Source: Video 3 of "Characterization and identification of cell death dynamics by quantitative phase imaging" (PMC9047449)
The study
The authors use label-free quantitative phase imaging (diffraction phase microscopy) to follow single human retinal pigment epithelium cells (hTERT-RPE-1). Hydrogen peroxide (600 to 700 µM) is used to induce cell death, and shape and phase features are measured over time.

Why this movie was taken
It is one of three example cells shown with their feature curves. Whether this cell was itself exposed to peroxide is not stated. Top right: cropped, segmented cell, colour showing phase (0 to 4.5 rad; related to dry mass per unit area); scale bar 9.6 µm. Below: a grey image of the cell, probably the same phase data. Left: cell area, mean of central phase, fried-egg score (central region area/cell area), circularity and nuclear edge score (phase gradient at a detected nuclear edge; 0 if none is detected). Small end-point fluorescence panels show Caspase-3/7 reagent (caspase activity) and EthD-III (DNA dye for dead cells only). Images every 6 min; printed clock 0.0 to 2.4 h.

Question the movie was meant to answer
How, if at all, do this cell's shape and phase features change over time, and what do the end-point dyes show?

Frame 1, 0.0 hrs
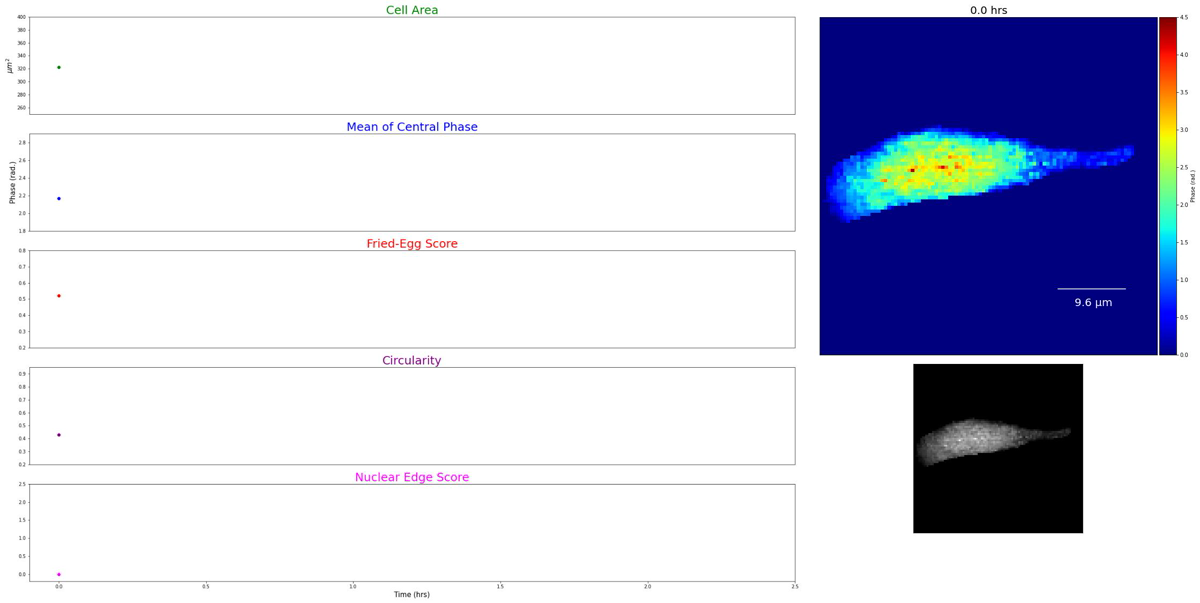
This RPE-1 cell is attached and polarised, with its dry mass piled over a thick central body and thinning toward the broad end, the process and one flank. Phase tracks protein and other solids through the cell's height, so the central rise to about 2.5-3 rad probably marks the nucleus and the crowded cytoplasm and organelles around it; the few brighter specks could be nucleoli, dense granules or noise. Adherent cells hold such a shape because integrin adhesions resist actomyosin tension. The broad, thin margin at one end and the narrow process at the other suggest a migrating cell with a front and a trailing tail, though one frame cannot show direction. Along the other flank, cytoplasm of about 1.6 rad stops abruptly in a straight line, so the outline there probably cuts off a thinner rim.

The features fit an elongated cell: area is about 320 µm², circularity about 0.43 and the central region about half the area. The nuclear edge score is 0, so no sharp nuclear boundary was detected, as expected if nucleus and cytoplasm grade into each other.

Peroxide can oxidise lipids, proteins and DNA. In another RPE line, ARPE-19, 300-500 µM killed cells mainly by necrosis without caspase-3 activation, with propidium iodide staining as early as 1 h [PMC3877549]. Whether this cell was exposed is unstated. Nothing here shows dying yet, but shape alone cannot exclude early damage, and no dye readout has appeared.

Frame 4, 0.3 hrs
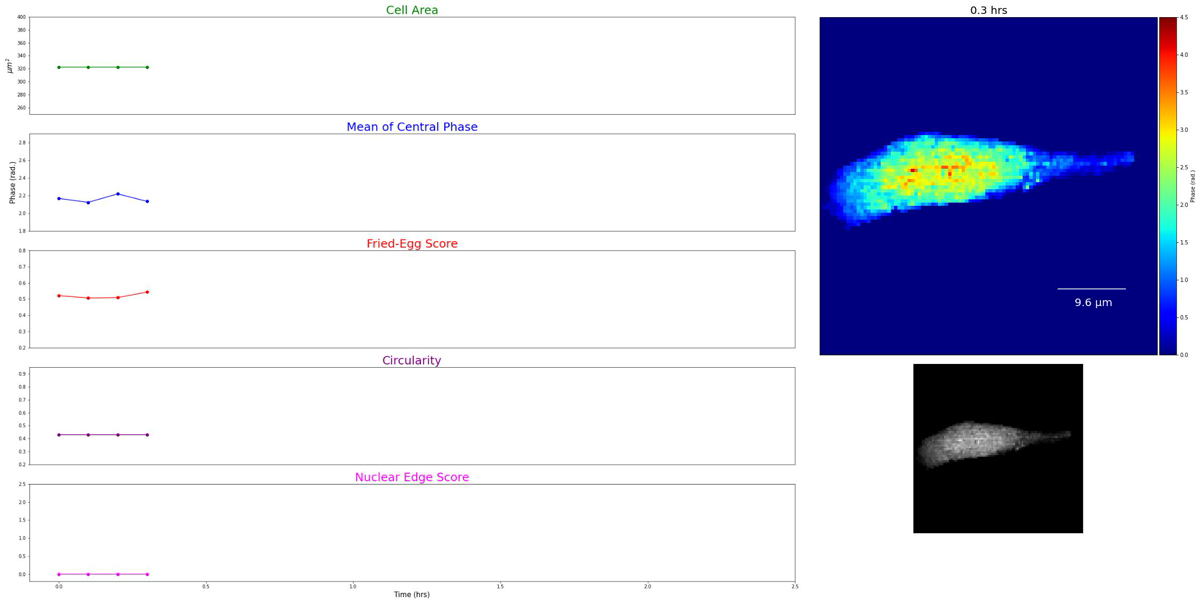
The cell is holding steady: over these 18 minutes it stays spread, with the same thick body, thin broad margin and narrow process. Its adhesions and cortical tension therefore still appear balanced, and its membrane shows no sign of large-scale mass loss. Central phase wavers around 2.1-2.2 rad with no trend, and the central region's share of the area edges from about 0.52 to 0.55, too little to call condensation. Area and circularity read exactly flat although the outline flickers slightly, so those values may be smoothed or held.

The process neither retracts nor lengthens clearly, so the migration suggested earlier gains no support, although a crop that follows the cell could hide its travel. One dense speck in the body persists, which makes random noise less likely, but a fixed imaging artefact remains possible. The nuclear edge score stays at 0. If peroxide is present, any early oxidative damage has not yet altered shape or mass distribution.

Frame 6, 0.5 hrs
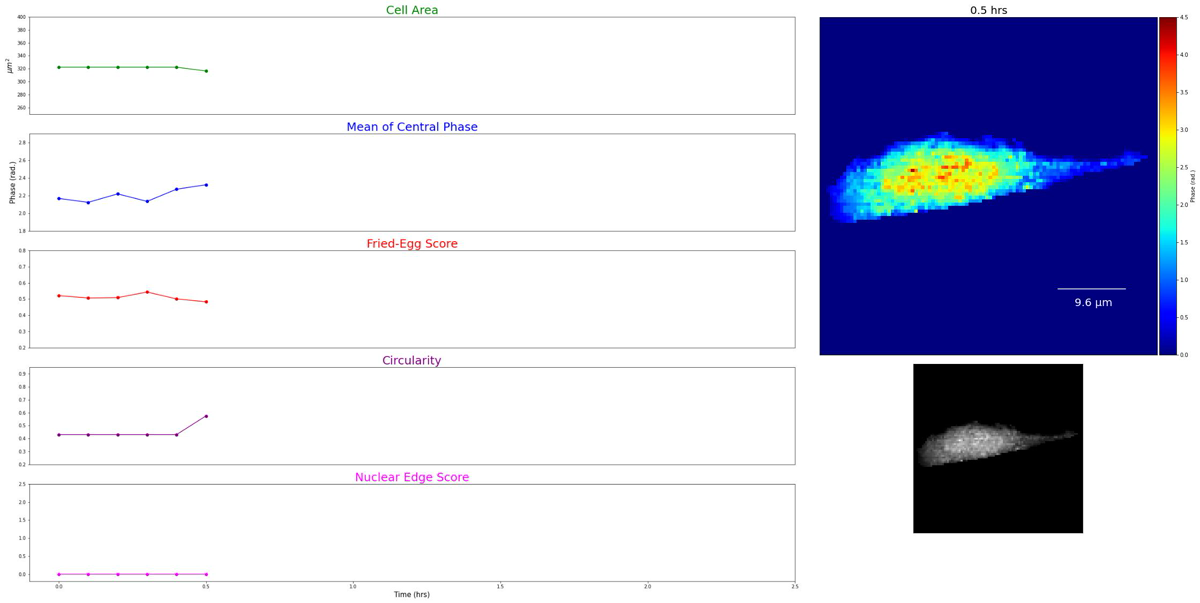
The cell is keeping its mass where it was and remains attached. Mean central phase climbs from about 2.13 to 2.32 rad over two successive readings, and a little more of the core reaches 3 rad or higher, which could suggest cytoplasm being heaped over the nucleus by actomyosin contraction. But where the same parts of the cell can be compared, the core gains less than 0.1 rad and the margins barely change, and the 0.3 h reading it rises from was a low one. Meanwhile the central region falls from about 0.55 to 0.48 of the area, so much of the rise probably comes from a tighter central mask that excludes the thinner rim. Water loss alone would not raise dry mass per unit area unless the footprint shrank.

The outline has been redrawn. One flank now includes a thin, ragged rim, and the process gains about 2 µm of faint tip, cytoplasm that a stricter outline could have missed earlier. The other flank ends in a straight line, as it already did at 0.0 h. Area slips only to about 316 µm². Circularity jumps to about 0.57, yet the narrow process persists, so the cell is not rounding up. With no clear blebs, large mass loss or nuclear edge, nothing distinguishes this from ordinary small variation.

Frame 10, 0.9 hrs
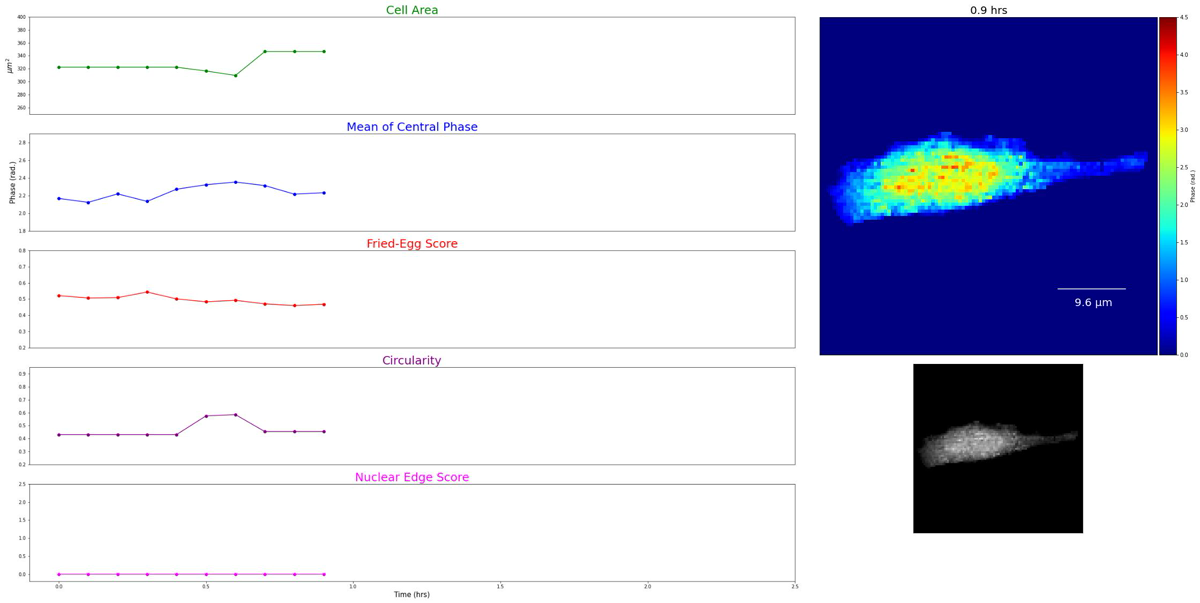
The cell is not contracting: it stays spread and attached, with no lasting concentration of mass. Mean central phase peaks near 2.35 rad at 0.6 h, then eases back to about 2.23 rad. Its largest step, from 0.7 to 0.8 h, lowers core, margins and process alike by about 0.1 rad, which fits a small shift in phase baseline rather than mass moving or leaking, since a leak should take most from the thickest part. The thick body stays in place, so adhesions and cortical tension still seem balanced.

Area dips to about 309 µm², then steps to about 347 µm² by 0.7 h and stays exactly level, as does circularity after dropping back to about 0.45. Some thin-margin spreading is possible, and the process looks broader, but such a step followed by identical values suggests a redrawn, then reused, outline. The fried-egg score drifts to about 0.47 mainly because that outline is larger; the central region itself remains near 150-165 µm².

There is still no nuclear edge, blebbing or large mass loss, so neither shrinkage nor lysis is evident.

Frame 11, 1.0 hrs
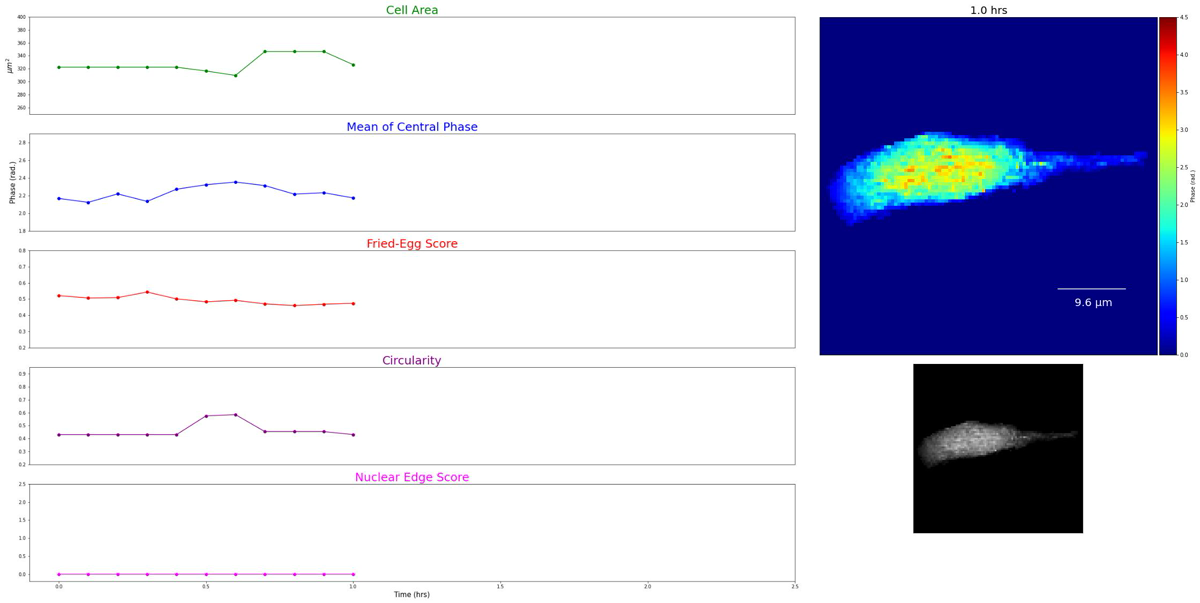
The cell is still holding its spread, polarised shape, and after an hour its features are back near where they started. Area drops from about 347 to 326 µm², close to the initial 322, as the uneven thin margin along one flank becomes smoother and the process narrows while keeping its length. The cell may have withdrawn a little thin lamella there, although faint edges are also where segmentation is least certain.

This is not the compaction expected of early apoptosis: if the cell were squeezing the same mass into a smaller footprint, phase should rise, yet mean central phase eases from about 2.23 to 2.18 rad, within its early range. Core, margins and process all read roughly 0.1 rad lower, so a baseline shift explains this better than leakage, which should take most from the thickest part. The cell shifts by about 1 µm within its crop here, and the fine pattern of dense specks now resembles 0.0 h more than 0.9 h. Some of it may therefore depend on where the cell falls on the image grid, rather than on granules moving.

With the process still extended and the nuclear edge score at 0, no death programme is visible.

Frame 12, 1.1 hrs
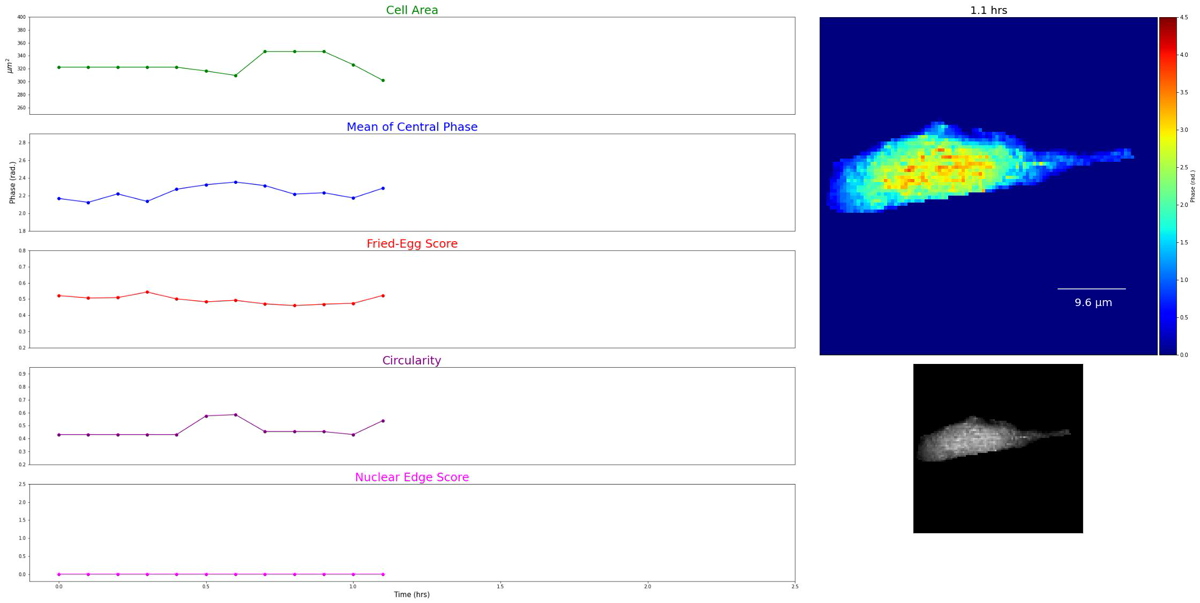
The cell holds its shape and mass; what changes is mainly how its thin periphery is outlined. Area falls to about 302 µm², the lowest yet, and the tail tip and one corner of the broad margin each end nearly 2 µm shorter. Instead of tapering, however, both now stop abruptly in cytoplasm of about 0.9 rad, so much of this is probably cut off rather than drawn in. The flank that loses its thin rim again ends in an unusually straight line, as at 0.0 and 0.5 h. A small peak stands out from the opposite flank, where a low nub had shown before 1.0 h; it could be a local protrusion or adhesion site.

Mean central phase rises to about 2.28 rad, but core, margins and process all gain about 0.16-0.19 rad together. Contraction would thicken the centre at the expense of the edges, so a baseline shift fits better.

The fried-egg score reaches about 0.52 because the total outline shrinks; the central region stays near 155 µm², so the core has not condensed. Circularity rises to about 0.54, yet the process persists, so this is not rounding. With no clear blebs or nuclear edge, death is still not evident.

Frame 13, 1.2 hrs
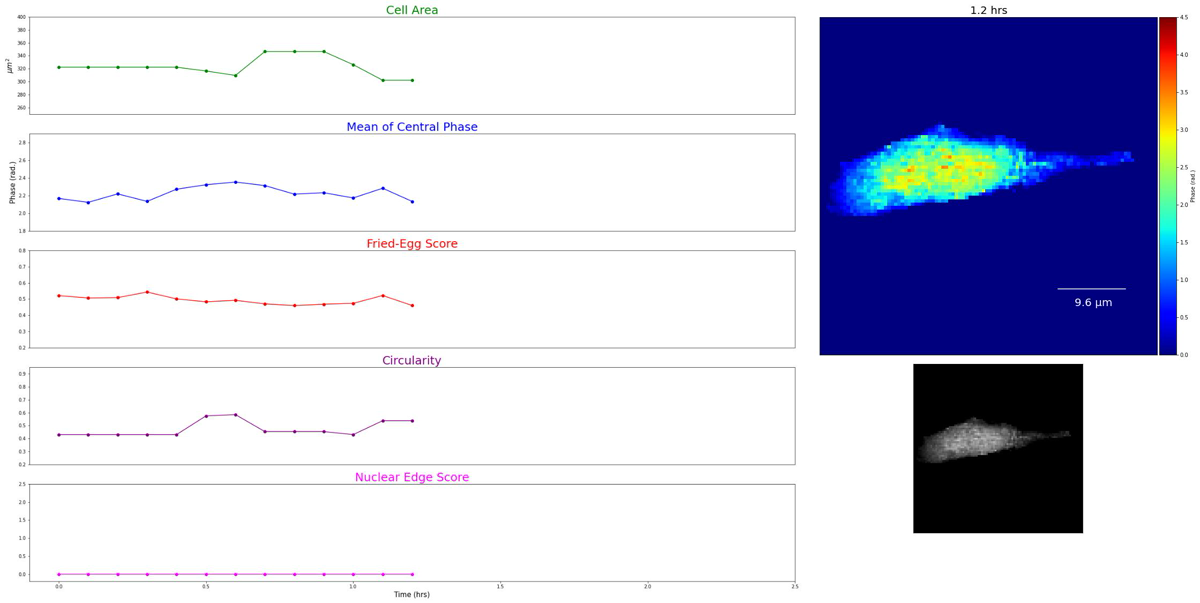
The cell keeps its footprint and probably its mass, although it reads as less dense. Mean central phase drops from about 2.28 to 2.13 rad, back to its lowest early values, while area (302 µm²) and circularity (0.54) repeat exactly, as if the outline was reused. Where the same places are compared, the core, its surroundings, the thin margin and the process all fall by nearly the same 0.27-0.29 rad. Mass moving outward would thicken the margins, and solids lost through a leaky membrane should lower the thick core far more than the thin rim. An equal drop everywhere therefore points to a shift in phase baseline, reversing the rise at 1.1 h, rather than to relaxation or leakage.

The fried-egg score falls to about 0.46 with area constant, so the central region shrinks to roughly 140 µm², probably because fewer places are dense enough to count as centre rather than because the nucleus condensed. The process stays extended, the small peak on the flank persists, and no blebs or nuclear edge appear, so neither apoptotic shrinkage nor lysis is established.

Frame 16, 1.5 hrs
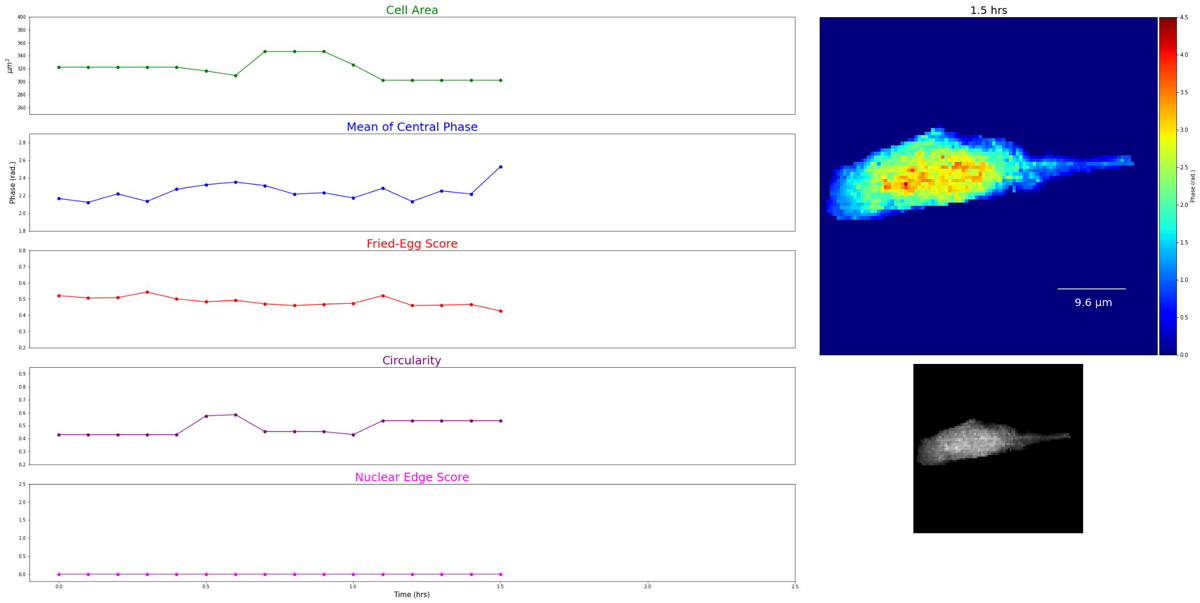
The cell is most likely not condensing, although its core reads denser than at any time so far. Mean central phase moves only between 2.13 and 2.25 rad until 1.4 h, then jumps to about 2.53 rad within 6 minutes, and much of the core now reads 3 rad or more. Yet the core gains about 0.28 rad while the margin and process gain about 0.23-0.25 rad. Cortical contraction or chromatin condensation would add to the centre and leave the edges thinner or unchanged, and synthesis could not add this much mass in minutes. A phase-baseline shift therefore explains most of the jump.

The fried-egg score falls to about 0.43 at an unchanged 302 µm², so the central region tightens to about 130 µm². With the footprint constant, this tighter central mask does not by itself show the nucleus shrinking. A compact dense spot about 1 µm across becomes distinct toward the broad end of the body; it could be an organelle cluster or a fixed artefact.

The process stays extended, and no clear blebs or nuclear edge appear. Death is not established.

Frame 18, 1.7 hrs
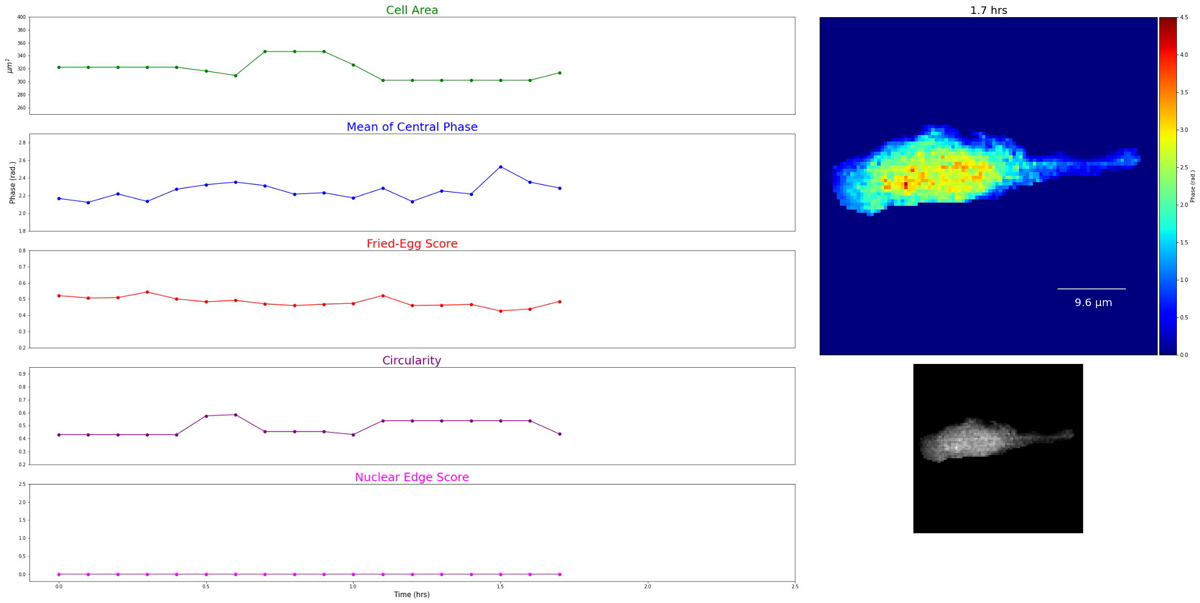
The cell is steady, with no condensation: the high phase at 1.5 h is already gone. Mean central phase falls from about 2.53 to 2.35 and then 2.28 rad, while the central region widens again from about 130 to 152 µm². Most of the fall came within 6 minutes and lowered core, margin and process equally, by about 0.18 rad, as a returning phase baseline would. Condensing chromatin or sustained contraction should have kept the core compact and dense.

After repeating 302 µm² since 1.1 h, area rises to about 314 µm² with a redrawn outline. The process looks thicker and its tip broader, reaching nearly 1 µm further, but the old outline had stopped abruptly in cytoplasm of about 0.8 rad there, so this tip was probably already present and cut off. The corner of the broad margin ends about 1 µm shorter, now abruptly at about 1.2 rad, while the shared parts of the margin keep their phase. Tip protrusion with release at the opposite end is possible but not needed to explain this.

Circularity drops to about 0.44 because of the longer, more irregular edge. The dense core stays put, and no rounding, clear blebs or nuclear edge points to death.

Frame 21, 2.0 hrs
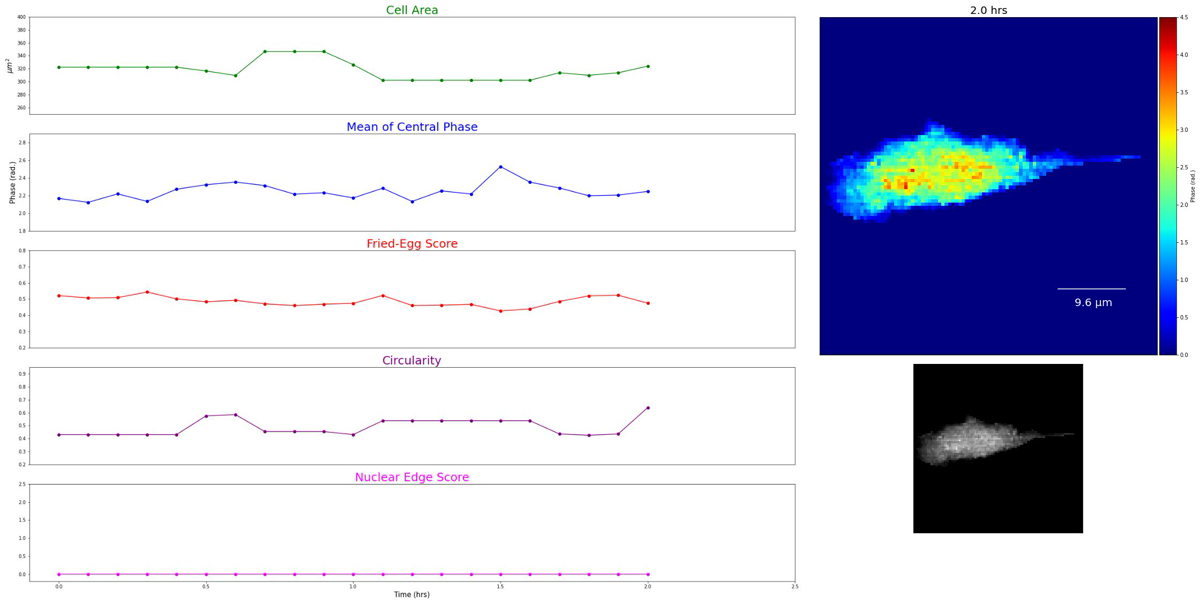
The cell keeps its body, mass and attachment, while its outline changes abruptly at both ends. The process holds its width of about 1.7 µm until 1.9 h, then within 6 minutes its outer half is drawn as a thread about 0.6 µm wide whose tip stays put. This looks at first like cytoplasm draining from a tail anchored at its tip. But the thread keeps much the same phase its strip of the process had before, while the densest strip beside it, about 0.8-0.9 rad at 1.9 h, goes straight to zero instead of thinning. A narrower outline that cut most of the process away explains that better than emptying.

The broad margin and adjoining flank extend by nearly 1 µm, lifting area from about 314 to 324 µm². The corner that had ended abruptly now tapers further, so this too is probably rim brought back inside the outline rather than new spreading.

Circularity leaps to about 0.64 although the cell is as elongated as before, so this reflects the outline, not rounding. Central phase stays at 2.2-2.3 rad, the margins keep their phase, the dense core persists, and no clear blebs or nuclear edge appear, so death remains unsupported.

